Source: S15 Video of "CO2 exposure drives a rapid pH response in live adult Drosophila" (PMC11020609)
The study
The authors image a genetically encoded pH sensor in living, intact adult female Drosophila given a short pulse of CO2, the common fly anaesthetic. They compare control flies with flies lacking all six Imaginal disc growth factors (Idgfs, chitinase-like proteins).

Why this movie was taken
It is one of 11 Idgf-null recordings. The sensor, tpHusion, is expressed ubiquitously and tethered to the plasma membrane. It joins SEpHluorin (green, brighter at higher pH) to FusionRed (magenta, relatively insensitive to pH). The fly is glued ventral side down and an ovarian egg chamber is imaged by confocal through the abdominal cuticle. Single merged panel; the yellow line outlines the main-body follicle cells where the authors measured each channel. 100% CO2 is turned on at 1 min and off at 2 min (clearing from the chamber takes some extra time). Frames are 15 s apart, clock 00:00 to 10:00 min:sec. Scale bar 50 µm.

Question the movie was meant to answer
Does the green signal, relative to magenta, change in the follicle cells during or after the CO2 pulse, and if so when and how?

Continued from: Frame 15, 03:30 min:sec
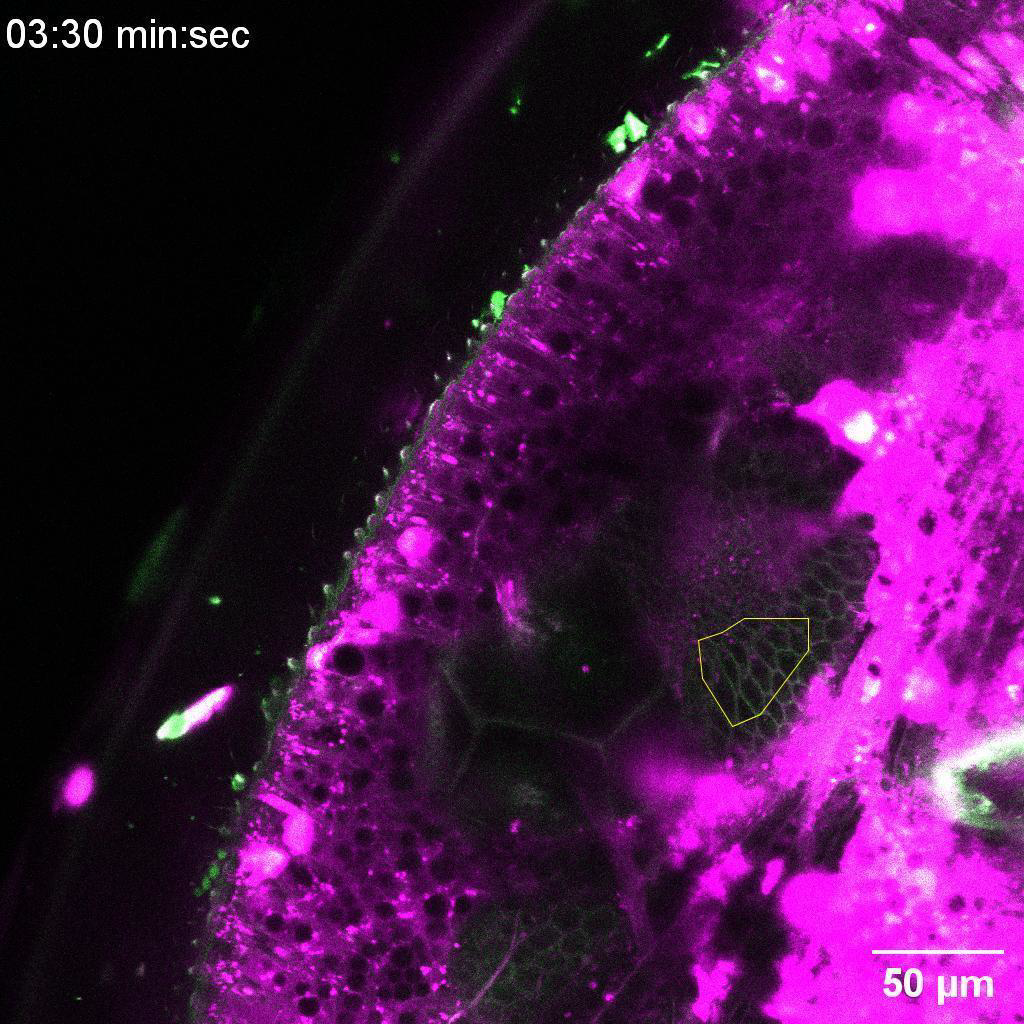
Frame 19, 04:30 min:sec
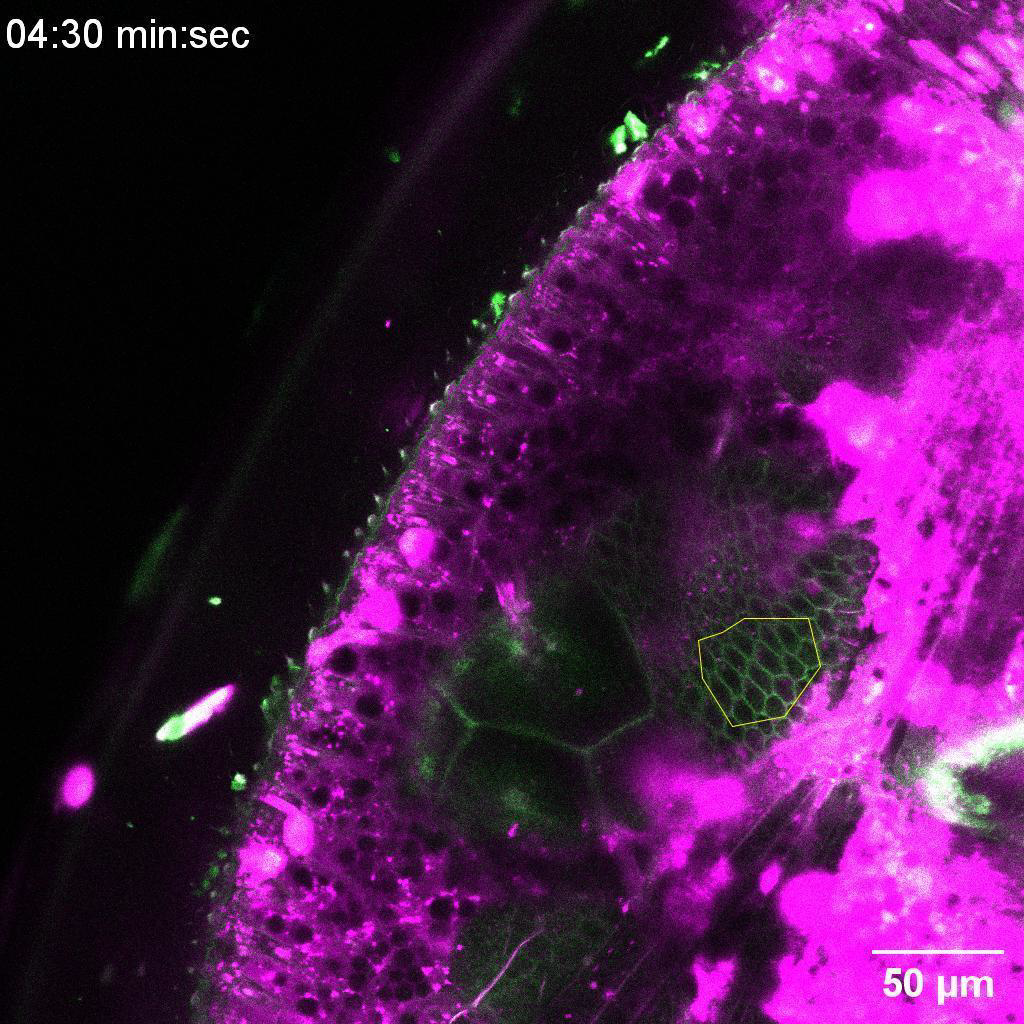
The follicle cells keep recovering towards alkaline through this minute. SEpHluorin strengthens at every time point, and by 04:30 it clearly dominates their borders. Its ratio to FusionRed regains the pre-CO2 level by about 04:15 and stands slightly above it at 04:30. The presumed nurse-cell borders rise in step, with a diffuse SEpHluorin haze now inside their outlines, as does the neighbouring follicle mosaic. The cuticle signal does not rise with them, so a real rise in pH across germline and epithelium fits better than a general brightness change. The haze may be internal or out-of-focus membrane.

Recovery is slower than the fall: acidification was nearly complete within about 45 s, whereas this rise has taken about two minutes. Gradual CO2 clearance probably sets much of that pace, with acid extrusion adding to it. An overshoot is possible but not established: SEpHluorin itself has only returned to about its starting strength, and the ratio is high because FusionRed in these cells remains about 15% below its start.

The follicle cells also look wider and less stretched as the adjacent muscle shifts, probably through relaxation, and this may sharpen some borders. The epithelium stays intact, so the acid load was reversible even without Idgfs.

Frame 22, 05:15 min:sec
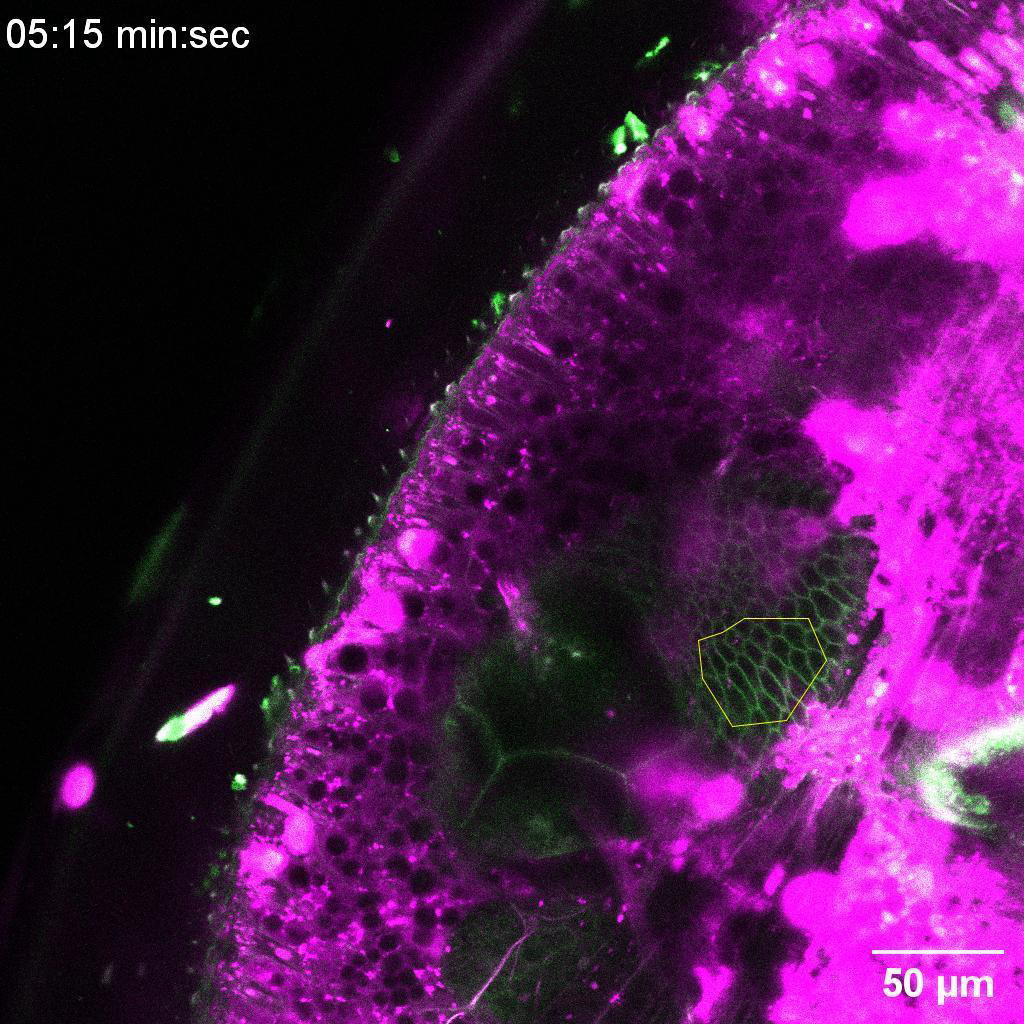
The follicle cells have largely completed the visible part of their recovery, and the rise in pH is slowing or levelling off. SEpHluorin clearly leads FusionRed along their borders throughout these 45 s, but the ratio only fluctuates, with no net gain since 04:30. Most of the excess CO2 has probably now left, so less acid remains to be removed and pH is settling. The ratio lies at or slightly above its pre-CO2 level, with SEpHluorin just short of its starting strength and FusionRed somewhat lower, so a true overshoot is not established.

The larger change is mechanical. From 05:00 the egg chamber shifts, and by 05:15 the outlined follicle cells look narrower and more elongated, so their widening at 04:30 was not lasting. Ovarian or abdominal muscle contraction, perhaps returning as anaesthesia lifts, is a likely cause. Presumed nurse-cell borders move and one fades, yet those still in focus keep their SEpHluorin lead, so this looks like displacement rather than renewed germline acidification.

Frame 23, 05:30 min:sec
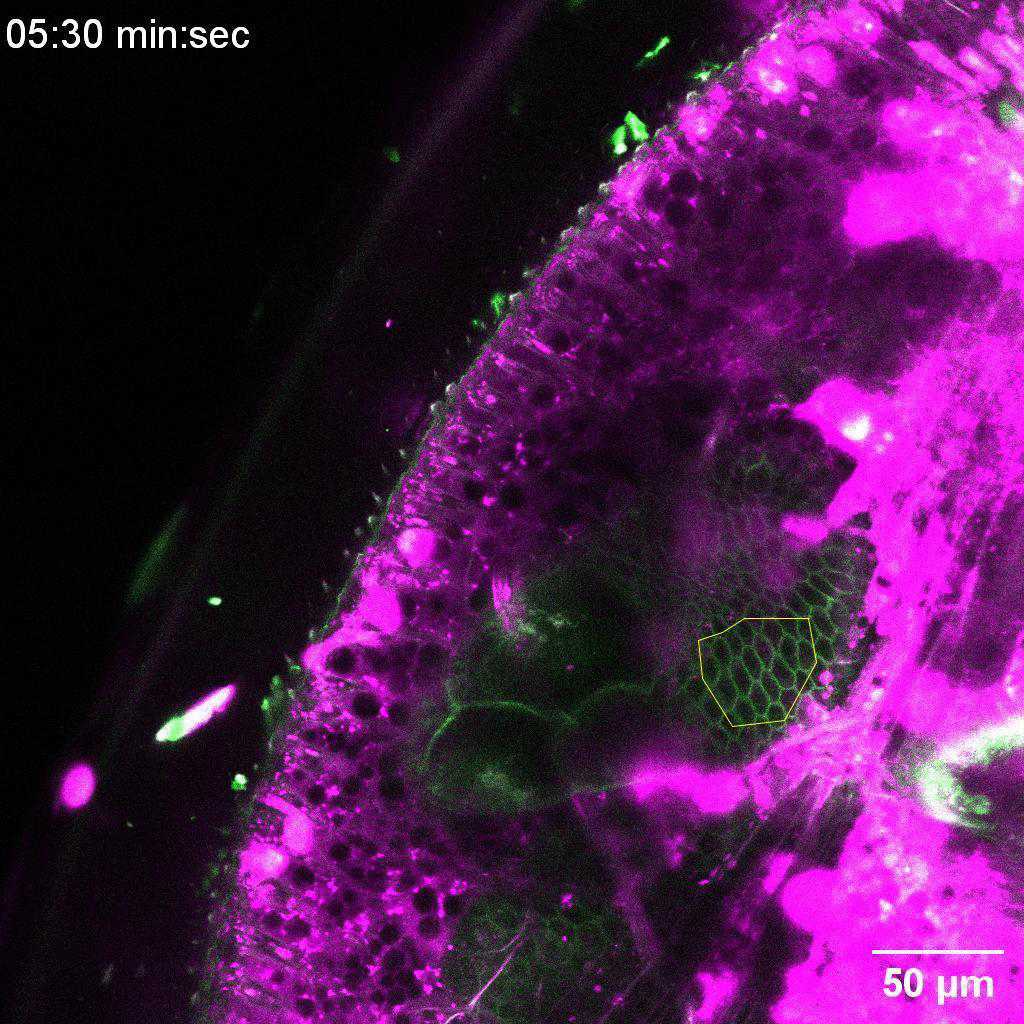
The follicle cells hold their recovered pH while the egg chamber is moved again, so the main event in these 15 s is mechanical. The narrow, slanted cells of 05:15 are now shorter and more regular polygons. SEpHluorin still leads FusionRed along their borders at about the same strength, which supports the slowing or levelling of pH noted earlier.

This quick return of shape suggests elastic strain on an intact epithelium rather than cell rearrangement. Relaxation or a shift in pull of ovarian or abdominal muscle probably caused it, since the fibrous tissue and bright lobes beside the chamber move too. Ovarian muscle sheaths are known to contract rhythmically, but 15 s sampling cannot show a rhythm here.

The presumed nurse cells now show bulging, arched borders where a three-way junction lay, probably through displacement and a new optical plane. These borders keep their SEpHluorin lead, so there is no sign of renewed germline acidification. Small polygonal mosaics, probably follicle cells of neighbouring chambers, also come into view with SEpHluorin dominant.

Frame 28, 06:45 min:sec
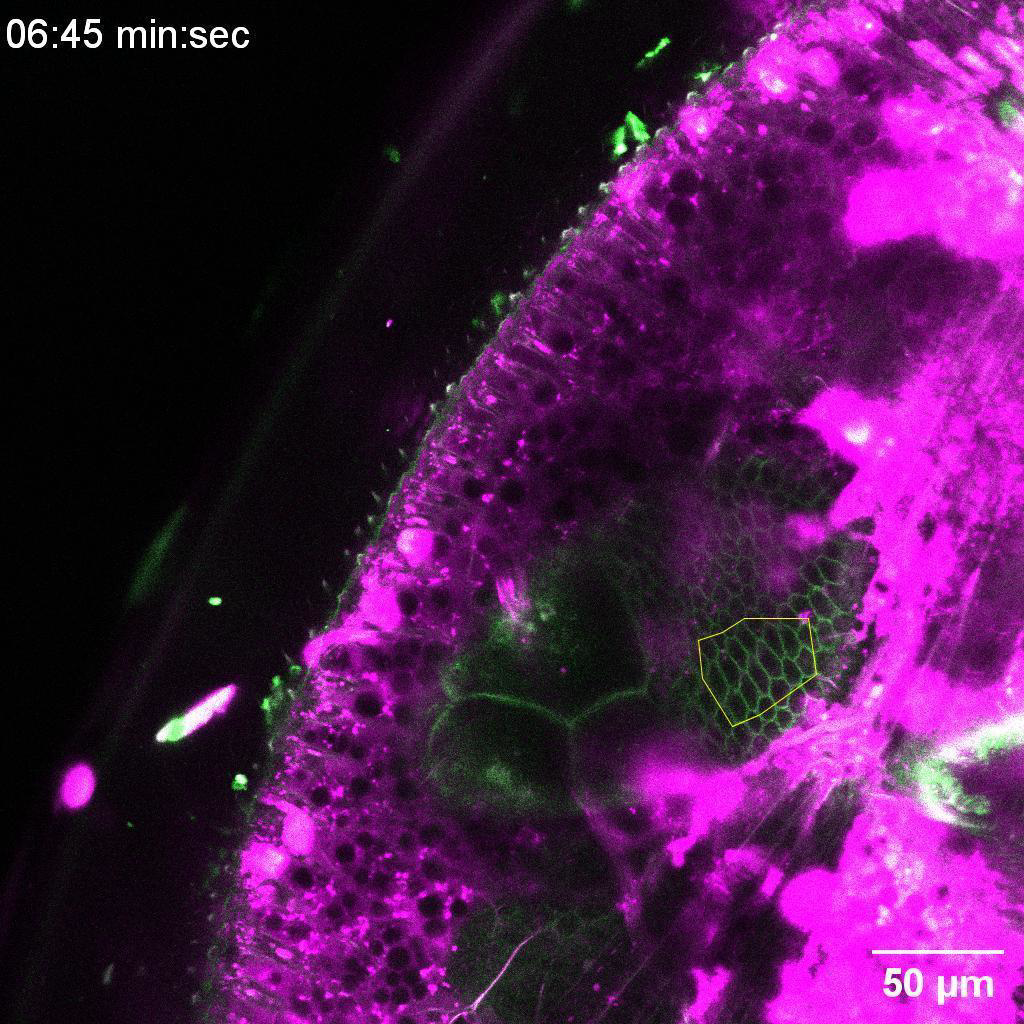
The follicle cells now hold a pH plateau: SEpHluorin leads FusionRed along their borders at much the same strength from 05:30 to 06:45, with only small fluctuations between time points. The climb that ran until about 04:30 has therefore essentially stopped. Most of the CO2 load has probably cleared, and acid production, buffering and membrane transport are roughly in balance. These cells can evidently hold a recovered pH for over a minute without Idgfs. The ratio sits about 15-20% above its pre-CO2 level, which could be a mild alkaline overshoot. However, SEpHluorin itself has only regained its starting strength, while FusionRed stays about 15% lower, so a different plane or less FusionRed in view could also produce it.

The presumed nurse cells show their three-way junction again by 05:45, and it persists with SEpHluorin dominant. This supports the view that their arched borders at 05:30 reflected displacement, and it gives no hint of renewed germline acidification. Muscle and the adjoining bright lobes still shift, but the follicle cells keep nearly the same polygonal shapes, so any remaining contraction strains the epithelium only slightly.

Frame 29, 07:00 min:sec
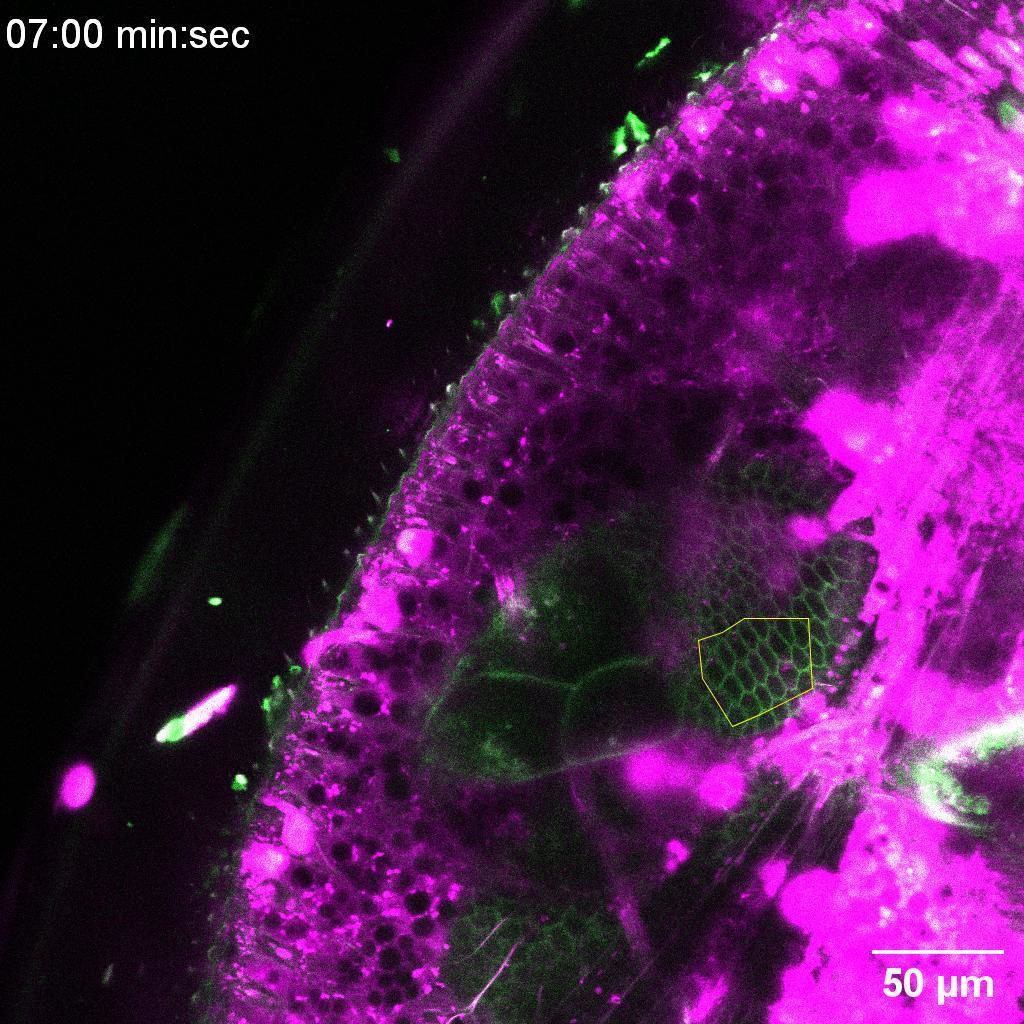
The follicle cells keep their pH plateau while the egg chamber is displaced again, so the event in these 15 s is mechanical. SEpHluorin leads FusionRed along their borders about as strongly as at 06:45, five minutes after the gas was turned off, with no sign of renewed acidification. The cells in the outlined region now look somewhat smaller and more tightly packed, which fits mild compression or a slightly different optical section through the epithelium.

The presumed nurse cells shift too: their three-way junction moves and its arched borders flatten or re-angle, yet still carry SEpHluorin. A thin line with more FusionRed now marks the chamber's lower margin, perhaps the muscle sheath or overlying epithelium coming into focus. The adjoining bright tissue changes from an irregular mass into rounded lobes, and a neighbouring chamber's follicle mosaic becomes clearer. Ovarian or abdominal muscle contraction probably drives this shared movement, as at 05:00 to 05:30.

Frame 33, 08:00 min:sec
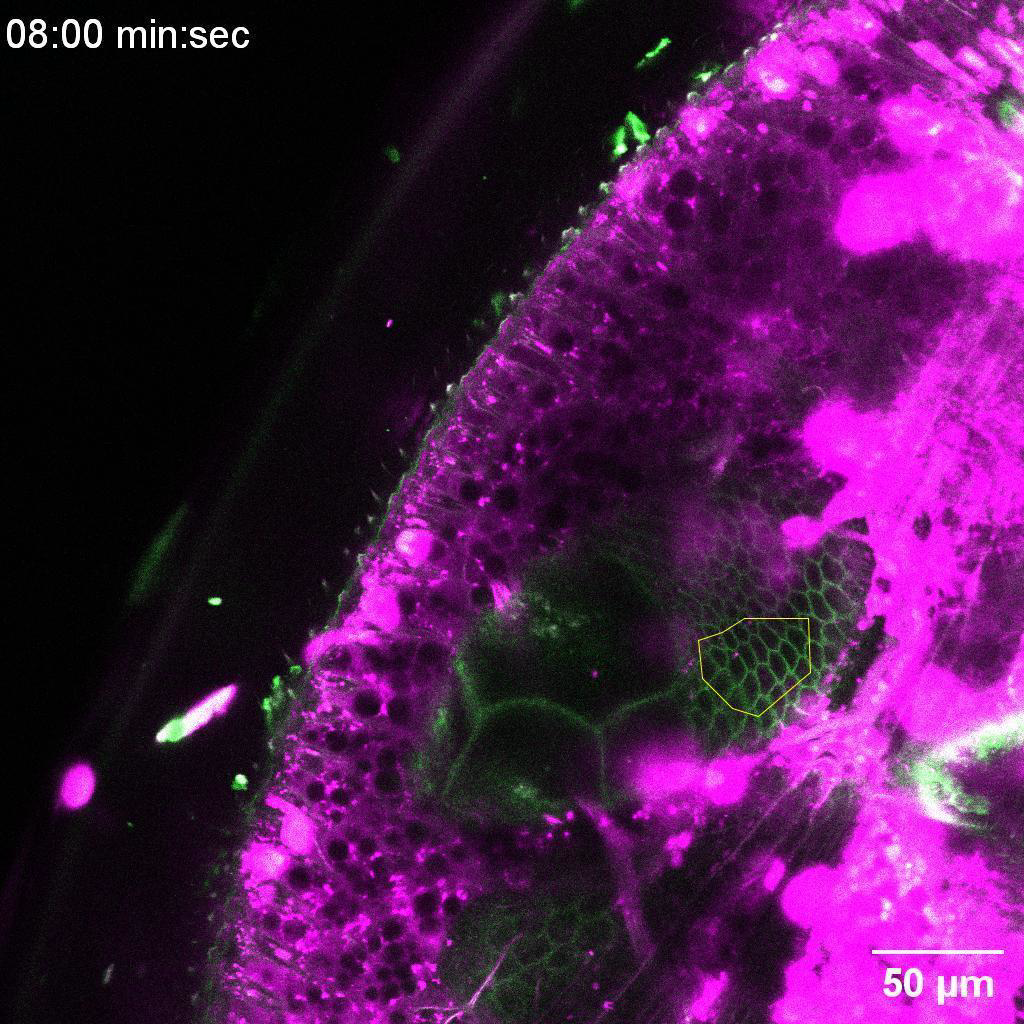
The follicle cells keep their recovered pH through another minute of movement, six minutes after the gas was turned off. SEpHluorin leads FusionRed along their borders from 07:30 to 08:00. At 07:15 the two are about level in the outlined cells, but the egg chamber has slid and the outline now covers cells under a FusionRed-rich haze, so displacement explains this one dip better than acidification. The slight brightening at 08:00 is within the variation that focus can cause.

The egg chamber moves away from the rounded lobes by 07:15, then swings back past its starting position by 08:00. At 07:15 the follicle cells at its lower margin are narrow and crowded, yet by 08:00 the mosaic there is regular again, supporting elastic strain. This reversal favours muscle contraction and relaxation over steady settling, though the muscle responsible is unclear.

A second polygonal mosaic appears just across the thin FusionRed line from 07:15 to 07:45, so that line is probably sheath between two egg chambers rather than an epithelium. By 08:00 both are out of view. The presumed nurse cells show more of their outlines, including a second junction, with SEpHluorin dominant, so germline pH also appears to remain recovered.

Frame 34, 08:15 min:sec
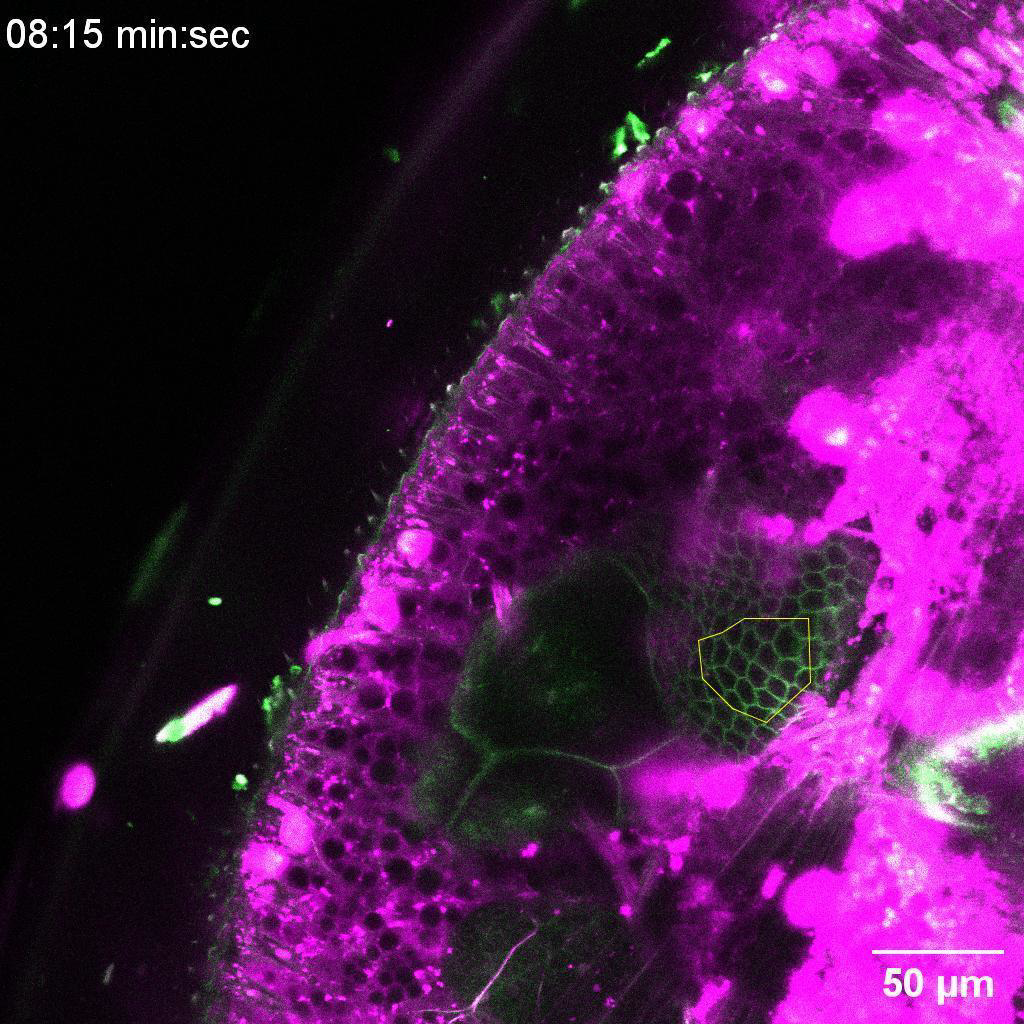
The follicle cells hold their recovered pH while the egg chamber is strained again, so this interval is mainly mechanical. The cells in and around the outlined region were narrow and elongated at 08:00 and are now wider, rounder polygons, yet SEpHluorin leads FusionRed along their borders about as strongly as before. The shape change within 15 s, without any obvious loss of packing, again points to elastic deformation. Relaxation or a changed pull of ovarian or abdominal muscle probably caused it, since the adjacent bright tissue shifts too while the cuticle stays put.

The presumed nurse cells move more than the follicle cells. Their arched border flattens and both its junctions shift, and a curved border now appears beside the follicle mosaic, so the chamber has probably tilted or deformed as well as slid. These borders remain SEpHluorin-dominant, with no sign of renewed germline acidification. In the neighbouring chamber, the follicle mosaic fades as a fine branched strand, possibly a trachea, becomes clearer, which fits a different optical plane there.

